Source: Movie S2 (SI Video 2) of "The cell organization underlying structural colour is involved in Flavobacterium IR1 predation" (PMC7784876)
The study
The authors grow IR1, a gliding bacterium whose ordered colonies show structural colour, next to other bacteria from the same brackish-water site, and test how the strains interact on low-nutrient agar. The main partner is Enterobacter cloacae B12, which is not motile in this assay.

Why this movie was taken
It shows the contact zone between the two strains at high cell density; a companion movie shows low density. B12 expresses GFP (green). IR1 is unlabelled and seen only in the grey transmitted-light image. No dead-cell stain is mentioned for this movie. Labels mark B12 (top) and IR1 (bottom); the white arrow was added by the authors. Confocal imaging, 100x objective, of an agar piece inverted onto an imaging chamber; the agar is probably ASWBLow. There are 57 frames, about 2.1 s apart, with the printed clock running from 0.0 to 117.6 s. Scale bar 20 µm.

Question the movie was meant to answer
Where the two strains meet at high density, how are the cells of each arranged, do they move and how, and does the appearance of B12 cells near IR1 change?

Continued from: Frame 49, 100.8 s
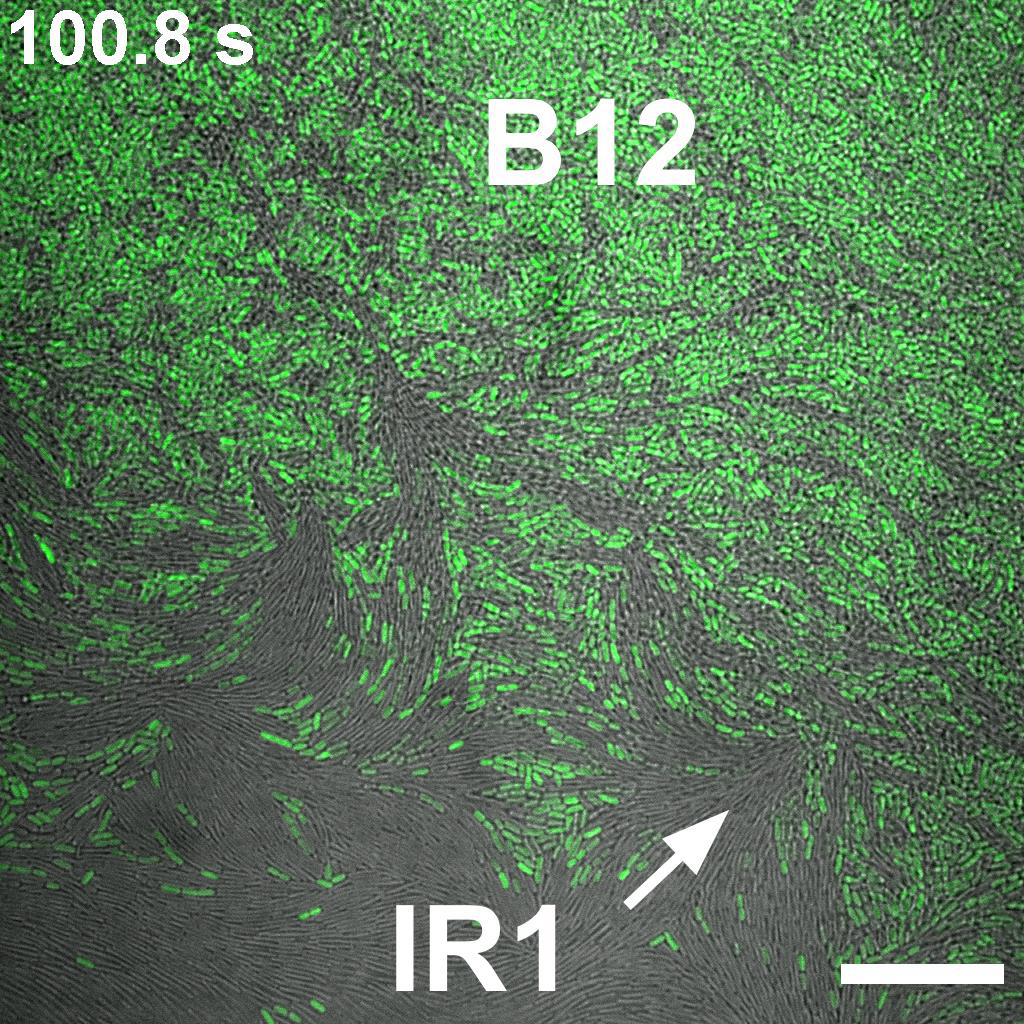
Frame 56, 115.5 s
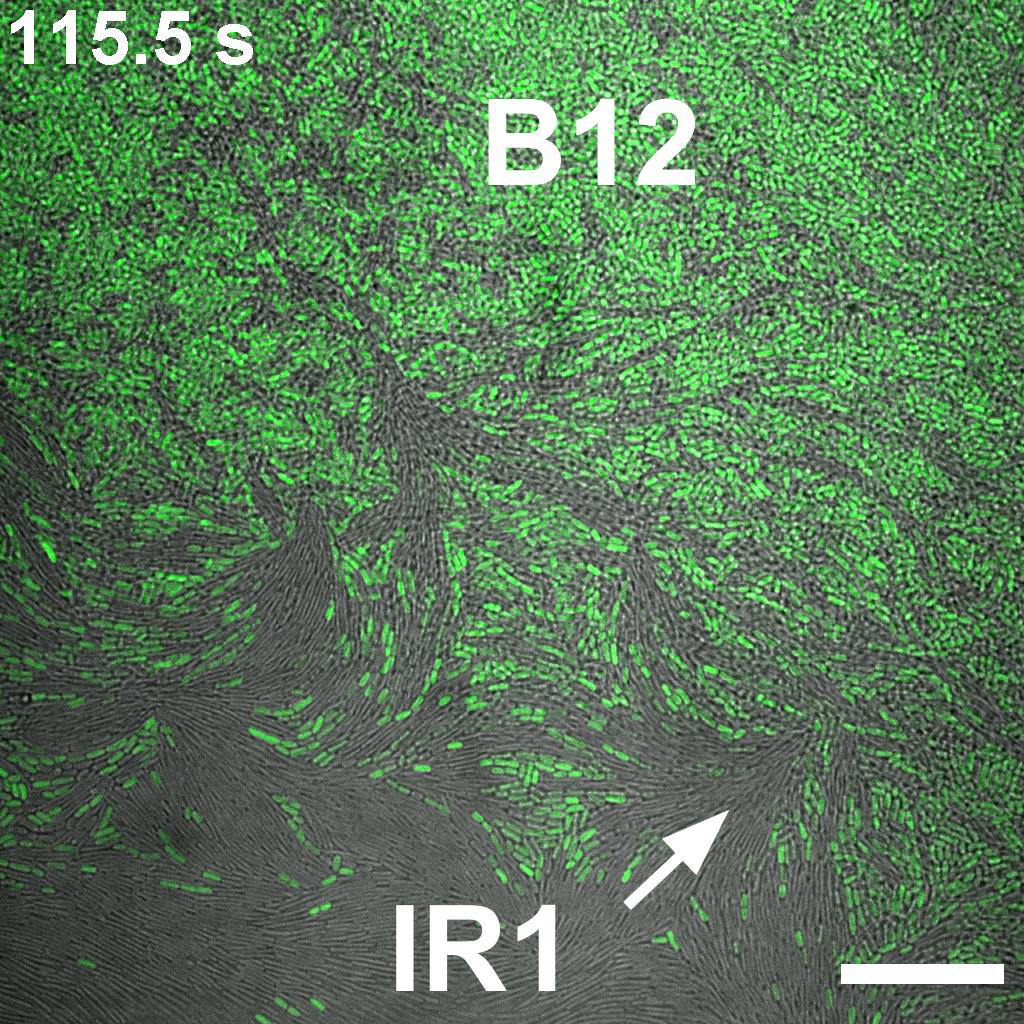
IR1 keeps the mixing zone under shear, and carriage has resumed weakly. The bright long rod on the lower sheet, which had wandered within about 1 µm since its jump near 65 s, slides 1-2 µm away from the arrow along the same path as before, about 1 µm of it in the last 2 s. Its stall was therefore a pause, as expected if the net pull from many gliders fluctuates. The arrowed convergence edges at most about 1 µm into B12, opposite to the rod, so IR1 still works as separate streams. The side bundle at the cone-shaped sheet holds the gap it opened without clearly deepening it.

Both B12 islands keep their ordered edges and misaligned interiors, which suggests that crowding confines shear to the margins.

The carried rod and several B12 rods isolated within IR1 remain bright and rod-shaped. Over nearly two minutes, the clear effect is mixing and alignment; slower killing, or leakage in cells that cannot be tracked, such as those dimming in the wedge, remains possible.

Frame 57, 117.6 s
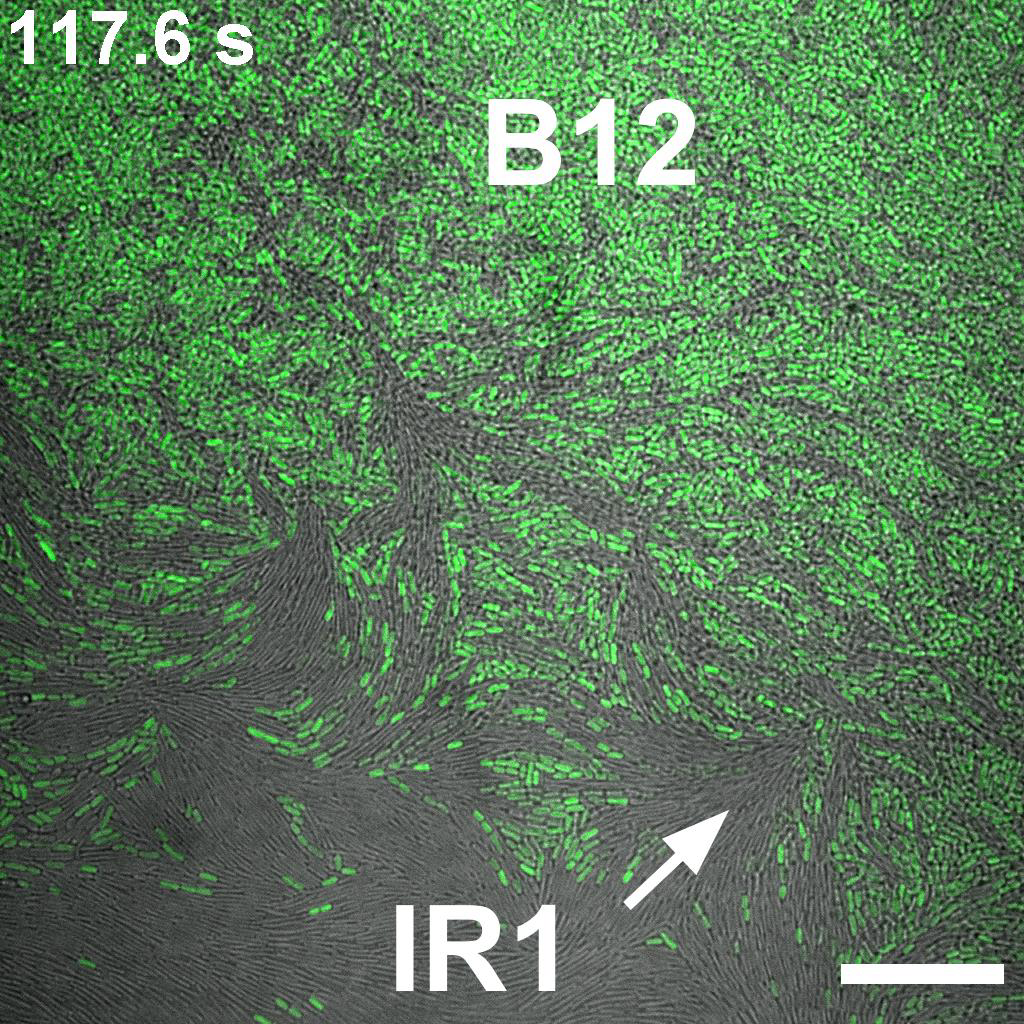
IR1 is still gliding as the movie ends: even across these last 2 s the texture of aligned rods inside its streams is largely rearranged, while deep B12 is almost identical in the two images. The streams nevertheless keep their outlines, and the B12 they enclose hardly moves. Motion inside a sheet and movement of its boundary are thus separate things, as expected when cells slide past one another in both directions. The arrowed convergence and the bright long rod on the lower sheet hold their places; the rod has moved in short bursts between pauses throughout, so one still step does not mean that carriage has ended. The small lens-like B12 group keeps a few rods standing across its middle, which fits packing that holds misaligned cells in place.

Over such a short step many B12 rods can be matched one to one, including those isolated within IR1, and none of those I can match abruptly disappears or loses its GFP. Sudden lysis is therefore not evident among them. The movie ends with IR1 infiltrating and ordering B12, while the question of slower killing stays open.

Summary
IR1 acts as a crowded sheet of self-propelled rods. Its cells glide at every moment: within 2 s the fine texture of its sheets is largely replaced, even where their edges stand still, while deep B12 barely changes. Non-motile B12 is pushed, carried and turned. At 0.0 s IR1 already ran in tongues through B12, leaving islands and single cells. A bright long B12 rod on the lower sheet was carried about 3 µm toward the arrow within 6 s, reversed, and slid back past its start by 29.4 s. It stalled near 50 s, jumped 1.2 µm toward the arrow near 65 s, and moved away again by 115.5 s. Its net shift was about 5.6 µm, made in bursts of up to 1 µm/s. The arrowed convergence advanced unevenly by roughly 8-10 µm in almost the opposite direction. A cone-shaped sheet split into two points around a B12 rod by 56.7 s, and one point reached 3-4 µm deeper by 100.8 s. Islands kept ordered edges and misaligned interiors, while distant B12 barely moved. IR1 thus invades by local penetration and shear, without a uniform front.

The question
The movie answers arrangement and movement clearly, and appearance only partly. IR1 forms aligned, curving sheets and tongues; B12 is crowded and poorly ordered away from IR1, but split into islands, files and single rods near it (0.0 and 117.6 s). IR1 moves continuously, although single cells cannot be followed at this density; in the low-density companion movie, single IR1 rods are seen gliding and turning back between B12 cells that mostly stay put. B12 beside IR1 moves passively, intermittently and in both directions. It changes orientation and grouping. Most B12 that can be followed stays rod-shaped and fluorescent to 117.6 s. One rod in the wedge beside the arrow dims to about half within 2 s (84.0-86.1 s); a bright rod appears 2 µm away by 92 s, so displacement and GFP loss cannot be told apart. Over the movie the fluorescent area of the small island falls by about a tenth, against a few per cent in deep B12, which cells leaving the area or the focal plane could explain. Rapid, widespread loss is not seen; slower killing stays open, and GFP alone cannot establish viability.

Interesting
First, IR1's lower sheet carries cargo both ways. B12 cells deeper in the sheet (a group of three, a pair and a lone rod) moved about 4-6 µm opposite to the bright long rod, and the long rod itself reversed. I am confident of the displacements, less so of the cause, perhaps IR1 lanes or reversals. In Myxococcus xanthus layers, local imbalances of gliding direction drive flows much stronger than the average [PMC11754464]. Sparse labelling of IR1 would test this.

Second, the triangular B12 island persists where IR1 streams of different orientation meet, whereas the arrowed convergence advances. In M. xanthus, comet-shaped defects in cell alignment draw cells in and triangular ones push them out [PMC11754464]. The island may sit at such a triangular defect; this is moderately likely. Mapping the IR1 orientation field and the residence time of B12 or inert rods would test it.

Third, non-fluorescent patches lie deep within B12. They stay almost unchanged from image to image, unlike IR1 sheets, so they are probably not rapidly gliding IR1. Dim or dead B12, cells out of focus, or jammed IR1 remain possible. IR1 is reported to undercut neighbouring colonies, staying on the agar with the prey above [PMC12376047], so B12 near IR1 could also leave the focal plane. Two-colour labelling, a dead-cell stain and z-stacks, with B12 alone as control, would separate these.

